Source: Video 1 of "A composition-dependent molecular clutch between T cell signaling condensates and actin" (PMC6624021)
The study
The authors rebuild T cell signalling condensates from purified proteins on supported lipid bilayers, with or without actin filaments and myosin II, and also follow LAT condensates in Jurkat T cells. They ask how condensates engage actin and whether their composition matters.

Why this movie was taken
It is the no-actin, no-myosin condition of the cell-free assay. TIRF microscopy, greyscale; the signal is His8-tagged phosphorylated LAT labelled with Alexa488 (pLAT), attached to the bilayer at 500 molecules/µm². Five panels side by side, labelled by composition, left to right: pLAT → Sos1 (pLAT, Grb2, Sos1); pLAT → pSLP-76 (plus phosphorylated SLP-76); pLAT → Nck (plus Nck as well); pLAT → N-WASP (all of these plus N-WASP); pLAT → WASP (the same with WASP in place of N-WASP). Buffer has 75 mM KCl. Each panel is 32 x 32 µm; scale bar 5 µm. One frame every 15 s; printed clock 0 to 900 s. When the partner proteins were added relative to 0 s is not stated.

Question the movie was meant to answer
Without actin, how do the pLAT condensates behave over time on the bilayer, and does this depend on their composition?

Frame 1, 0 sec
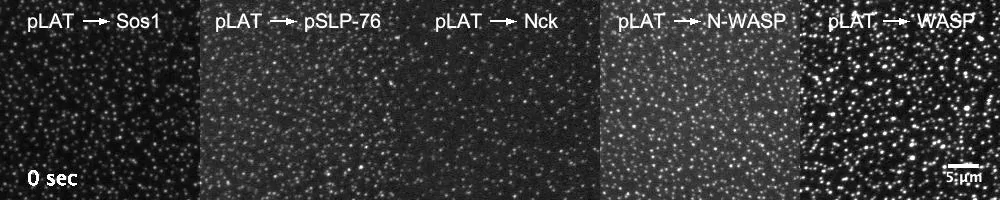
Each panel rebuilds the LAT signalling platform of an activated T cell on a fluid bilayer that stands in for the plasma membrane. In T cells, ZAP-70 phosphorylates LAT. Grb2 then docks on LAT's phosphotyrosines through its SH2 domain and grips Sos1's proline-rich motifs through its SH3 domains, so that Grb2-Sos1-Grb2 complexes bridge LAT molecules [PMC3291652]. Because these contacts are multivalent, they cross-link LAT into a two-dimensional condensate. Phosphorylated SLP-76 and Nck extend the network, and Nck's SH3 domains recruit N-WASP or WASP, which would normally activate Arp2/3 to build branched actin. With no filaments or myosin here, the condensates have only diffusion, collision and molecular exchange to reshape them, so the movie tests what the scaffold does unaided and whether added partners alter it.

pLAT has already condensed in all five mixtures: hundreds of small, separate puncta dot each membrane, so nucleation preceded the printed zero. The Nck mixture holds the sparsest condensates, about one per 3 µm² against one per 2 µm² elsewhere, though each is about as bright as a Sos1 or pSLP-76 condensate. The WASP condensates are brightest, some large enough to exceed the resolution limit, and several touch as doublets or short chains, perhaps about to fuse or merely unresolved neighbours. N-WASP puncta sit on a stronger haze, probably uncondensed pLAT, although brightness comparisons depend on matched display scaling. Whether any condensate moves or merges cannot be judged yet.

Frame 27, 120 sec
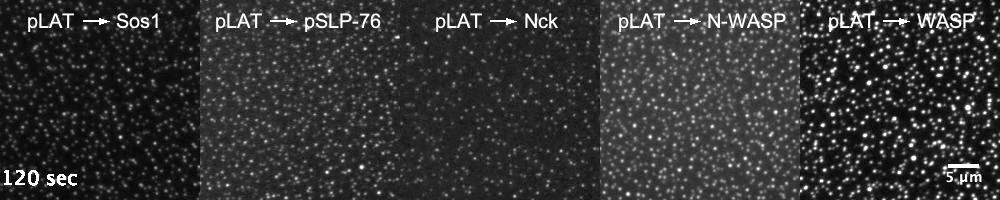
The condensates jostle and, where they meet, begin to fuse, so they behave as liquids from early on. In the N-WASP mixture, two neighbours draw together and by 90-105 s have become one round condensate with nearly twice the peak pLAT signal, while the summed signal of the pair stays about the same. That is what fusion predicts, and dimming or focus does not. A pSLP-76 pair by 45 s and a WASP pair by 60 s do likewise. Rounding within a frame or two means the Grb2, Sos1 and partner bonds to pLAT break and reform fast enough for line tension to reshape the merged body.

Movement is small and without shared direction, as thermal diffusion would give. WASP condensates roam furthest, typically about 0.18 µm over the two minutes, against 0.07-0.09 µm for Sos1, pSLP-76 and N-WASP and about 0.05 µm, near the measuring error, for Nck. About three quarters of the brighter Sos1 condensates can be matched close to where they began, including a bright pair that stays two separate spots. The drag of many bilayer-anchored LAT molecules probably slows each condensate. Brief brightness dips shared across a field recover, so they reflect focus rather than disassembly.

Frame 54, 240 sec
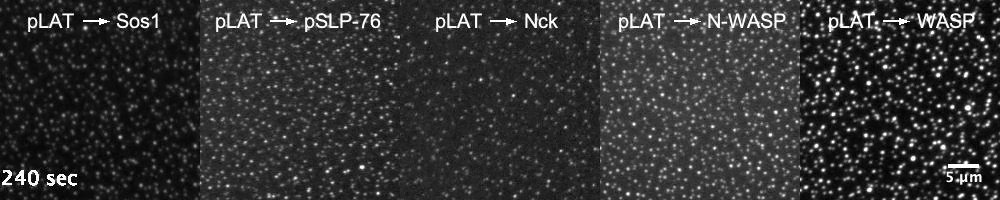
The condensates keep fusing when they touch, and the ability is now plain in four of the five mixtures. A Sos1 doublet that had stayed elongated for about a minute rounds up between 120 and 150 s into one spot about twice as bright at its peak, with little change in summed pLAT signal. Grb2-Sos1 cross-links alone are therefore dynamic enough for coalescence, without pSLP-76, Nck or a WASP-family protein. pSLP-76 pairs merge at about 135 s and again by 240 s, N-WASP pairs by about 135 and 165 s, and a WASP pair by about 195-210 s. In a row of three WASP condensates, two have blended into one elongated body by 240 s. The Nck condensates, which are sparser and less mobile, show no clear fusion, probably because few meet.

Fusion is still uncommon among hundreds of condensates. The condensates wander less than before, typically about 0.14 µm over two minutes for WASP and 0.04-0.07 µm for the others, with no shared direction. Among the WASP condensates the brightest move less than the dim ones, as drag that grows with the number of tethered pLAT molecules would predict. The WASP haze thins while its condensates keep their brightness, so uniform bleaching alone does not explain it; condensates may still be drawing in free pLAT.

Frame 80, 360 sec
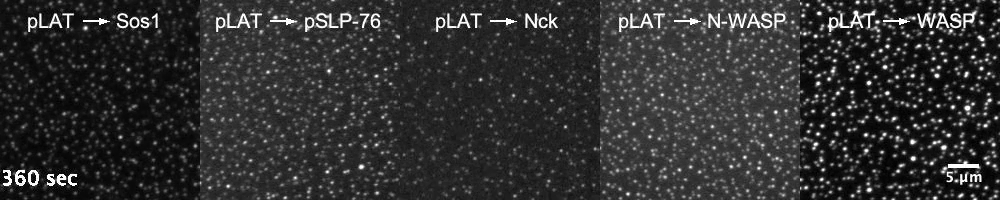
The condensates now move little, but neighbours that touch still coalesce. In the pSLP-76 field, one closely spaced pair becomes a single brighter spot at about 300 s, and another, near the brightest condensate, rounds up between 300 and 330 s and stays round. In both, the peak rises to nearly double while the summed pLAT signal is unchanged, so two condensates have fused rather than one having dimmed. Among the WASP condensates, the elongated body formed from two of a row of three draws in by 270 s to one compact bright spot, leaving the third member separate. A second WASP pair closes into one spot by about 345-360 s. Fusion is thus not peculiar to one composition, and it takes tens of seconds once contact is made.

The brightest pSLP-76 condensate holds its place throughout with its close neighbours still separate, so being near is not enough. Sos1, Nck and N-WASP condensates show no clear fusion in these two minutes. Nearly all condensates outside the WASP field end within 0.3 µm of where they began, in no shared direction. Adding Nck and WASP-family proteins supplies potential actin-binding links, but without filaments or motors, no force.

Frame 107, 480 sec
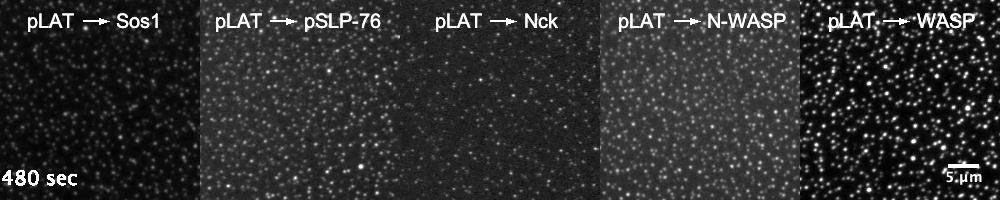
The condensates are close to arrested, with their pLAT scaffold intact, and fusion has become an occasional event. The clearest is among the WASP condensates: two neighbours meet end to end by 435 s and form one round, brighter spot by 450 s, which persists. Proximity alone does not do this. A bright Sos1 condensate and the dimmer one beneath it close up until they look joined at about 420 s, yet they have drawn apart again by 465 s, so they had probably only passed near each other below the resolution of TIRF.

Sos1 condensates otherwise keep their local pattern: the brightest sits beside the same close neighbours without absorbing them, and the typical shift over two minutes is about 0.04 µm, no more than the measuring error. WASP condensates remain the most mobile, at about 0.13 µm, again in no common direction. The Sos1 field is dimmer by 450-480 s, but its condensates persist in place, so bleaching or focus is likelier than dissolution. The pSLP-76, Nck and N-WASP condensates stay dispersed. Composition alters how far condensates wander, at least in these single fields, but produces no transport.

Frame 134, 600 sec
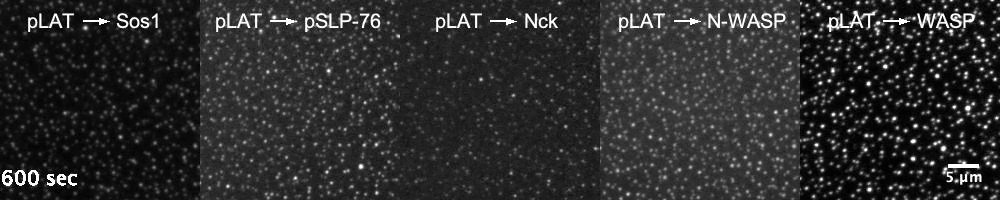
The condensates stay largely in place, but late fusions show that their scaffold is still fluid. In the WASP field, a pair that had hovered as two spots since 480 s collapses into one round, brighter condensate between 540 and 555 s. In the N-WASP field, a dim elongated pair becomes one compact spot by 525 s. In both, the summed pLAT signal hardly changes. Rounding within about 15 s after minutes of standing side by side suggests that making contact, rather than relaxing afterwards, is the slow step.

The WASP condensates also show that being close does not guarantee fusion. One bright, elongated doublet reorients and by about 570-585 s resolves into two spots, still separate at 600 s. Such neighbours were probably close without sharing a continuous scaffold, separated by less than TIRF can resolve. The largest WASP condensate stays round and in place without absorbing its close neighbours.

The brightest pSLP-76 condensates also hold position, and Sos1 and Nck condensates stay dispersed. Nck and N-WASP puncta look fainter at the end, but in an unchanged pattern, so bleaching or focus is likelier than dissolution. No composition generates collective movement without actin.

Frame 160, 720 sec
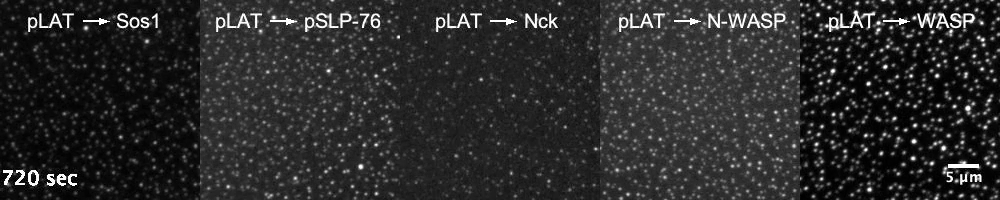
The condensates barely changed over these two minutes, and none clearly fused, which suggests that both routes to coarsening, collision with fusion and transfer of pLAT from small condensates to large ones, are slow on this membrane. Among the Sos1 condensates, nearly every punctum can be matched from start to end. The brightest keeps a dim shoulder and a separate close neighbour, and a smaller elongated one nearby never rounds up. Sos1 condensates that did fuse earlier rounded within tens of seconds, so these are more likely adjacent condensates that have not fused than one slowly relaxing body. Faint puncta also persist beside bright ones, so there is no visible ripening.

The N-WASP puncta are a little clearer again after looking faint at 600 s, so focus explains that dip, though a slow, steady loss of signal, probably bleaching, lies beneath it. The brightest pSLP-76 and largest WASP condensates hold position, and Nck puncta remain sparse and dispersed. WASP condensates still shift about 0.10 µm over two minutes, twice the apparent shift of the others, much of which is measuring error. Without actin, no composition produces shared movement.

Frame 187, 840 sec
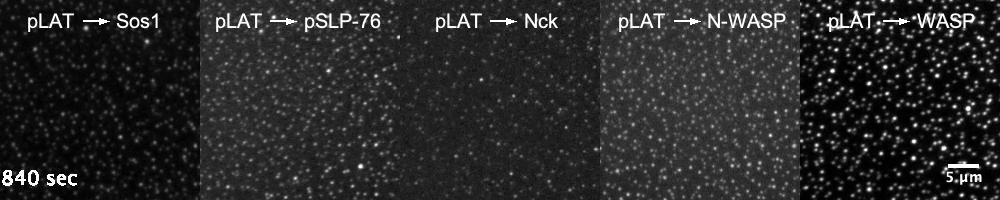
The condensates are nearly stationary, and their slow motion is enough to explain why they now rarely fuse. Sos1 condensates typically end within about 0.05 µm of where they were two minutes earlier, no more than the measuring error. After allowing for that error, their diffusion coefficient is at most about 10⁻⁵ µm²/s, far below the roughly 1 µm²/s known for lipids in fluid bilayers. With neighbours about a micrometre apart, encounters would take hours. WASP condensates are several times more mobile but still slow. Drag from many tethered pLAT molecules, or crowding and sticking to the support, probably sets this pace.

Where condensates already touch, they can still merge: in the N-WASP field, two members of a short chain draw together by 780 s into one round, brighter spot, with the summed pLAT signal unchanged and a dim third member left beside it.

The brightest Sos1 condensate still keeps its dim shoulder and separate neighbour. The field sharpens at 750 s and softens by 840 s while every pattern persists, so these swings are focus, on top of gradual fading that is probably bleaching. The brightest pSLP-76 condensate, the sparse Nck puncta and the WASP field also keep their patterns. Without actin, no composition yields shared movement.

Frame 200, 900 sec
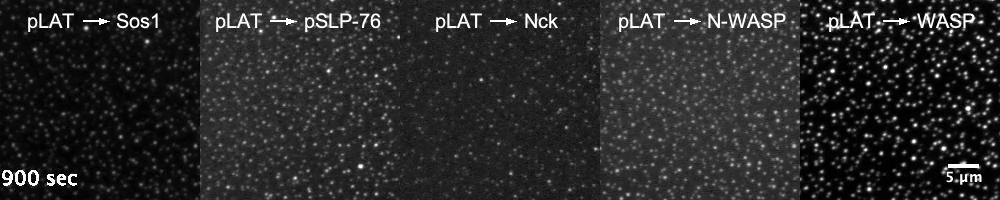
The condensates end the movie as separate pLAT clusters, nearly immobile on the membrane. Over this last minute the Sos1 condensates keep their pattern: the brightest still has its dim neighbour, and the elongated one below it has not rounded up. The brightest pSLP-76 condensate and the large WASP condensates also stay put. N-WASP puncta blur by 885 s while pSLP-76 puncta sharpen, and neither pattern changes, which fits each field drifting in focus on its own.

Over 15 minutes, then, multivalent binding alone keeps pLAT condensed in every mixture. Touching condensates fuse and round up, clearly in four of the five mixtures and mostly in the first minutes, while motion slows in all of them and never gains a shared direction. Near-stationary patterns are also usual in other LAT reconstitutions, where modelling attributes them to reduced diffusion within the LAT-rich phase [PMC13597086]. Nck and WASP-family proteins probably matter for motion by coupling condensates to actin, but this control cannot test that. It does suggest that directed transport seen with actomyosin would need force from the filaments and motors.

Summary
Phosphorylated LAT is cross-linked on the bilayer by multivalent Grb2 and Sos1, with pSLP-76, Nck and N-WASP or WASP extending the network in the later mixtures. All five mixtures already held hundreds of separate condensates at 0 s, so the movie shows their persistence and ageing rather than their nucleation. Condensates that touched could fuse: two spots became one round spot with a peak up to about twice as bright and a nearly unchanged summed signal, usually within 15-30 s. Examples are N-WASP by 90-105 s, Sos1 by 135-150 s, pSLP-76 by about 300-330 s and WASP by 240-270 and 540-555 s. Clear joinings outnumber the same change played backwards by 21 to 1, and most come early. Nck condensates gave no convincing fusion. Some neighbours stayed separate for minutes, and a Sos1 pair that looked joined at 420 s parted by 465 s. Motion slowed in every field, and by 720-900 s most condensates outside the WASP field moved no more than the measuring error. Gradual dimming left the patterns intact, so bleaching with focus changes explains it better than dissolution.

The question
Without actin, pLAT condensates persist as dispersed, liquid-like clusters that make small, undirected movements, fuse occasionally and then become nearly stationary. None of the five compositions shows collective drift or sweeping, and the movie answers that clearly. Fusion does not depend on composition in any simple way, since Grb2 and Sos1 suffice. Mobility and density do differ: WASP condensates move about twice as far as the others throughout (0.18 against 0.05-0.09 µm in the first two minutes), and Nck condensates are sparsest and least mobile. Each mixture has one field, however, time since mixing is unknown, and display scaling may differ. In the authors' matching movie with actin but no myosin, N-WASP and WASP condensates line up along filaments while Sos1 and pSLP-76 condensates stay mostly round and scattered, so composition matters most through actin binding, which this control cannot show.

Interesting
1. Condensates slow down with time in all five fields, most visibly in the first four minutes, although they hardly grow. Their networks may mature, they may stick to the support, or light may cross-link them. Confidence is high for the slowdown, low for its cause. Test by tracking from a known mixing time, with FRAP at successive ages, a changed support and reduced exposure.

2. Fusion, once begun, finishes within tens of seconds, yet other close neighbours stay separate for minutes and some Sos1 shoulders never round up. Contact may be the slow step, or edges may resist fusion, or older condensates may relax more slowly. Confidence is high that both behaviours occur, low about why. Test with two-colour condensates and super-resolution imaging, or by pushing pairs together at different ages.

3. The pLAT haze between WASP condensates falls to well under half by 900 s, and until 240 s the condensates do not dim with it, whereas the stronger N-WASP haze falls only modestly. WASP condensates may keep drawing in free pLAT, or unbound label may be lost. Confidence is moderate for the early divergence, low for its cause, since bleaching and display offset are unknown. Test with calibrated intensities, a bleaching control and replicate bilayers, titrating each protein.

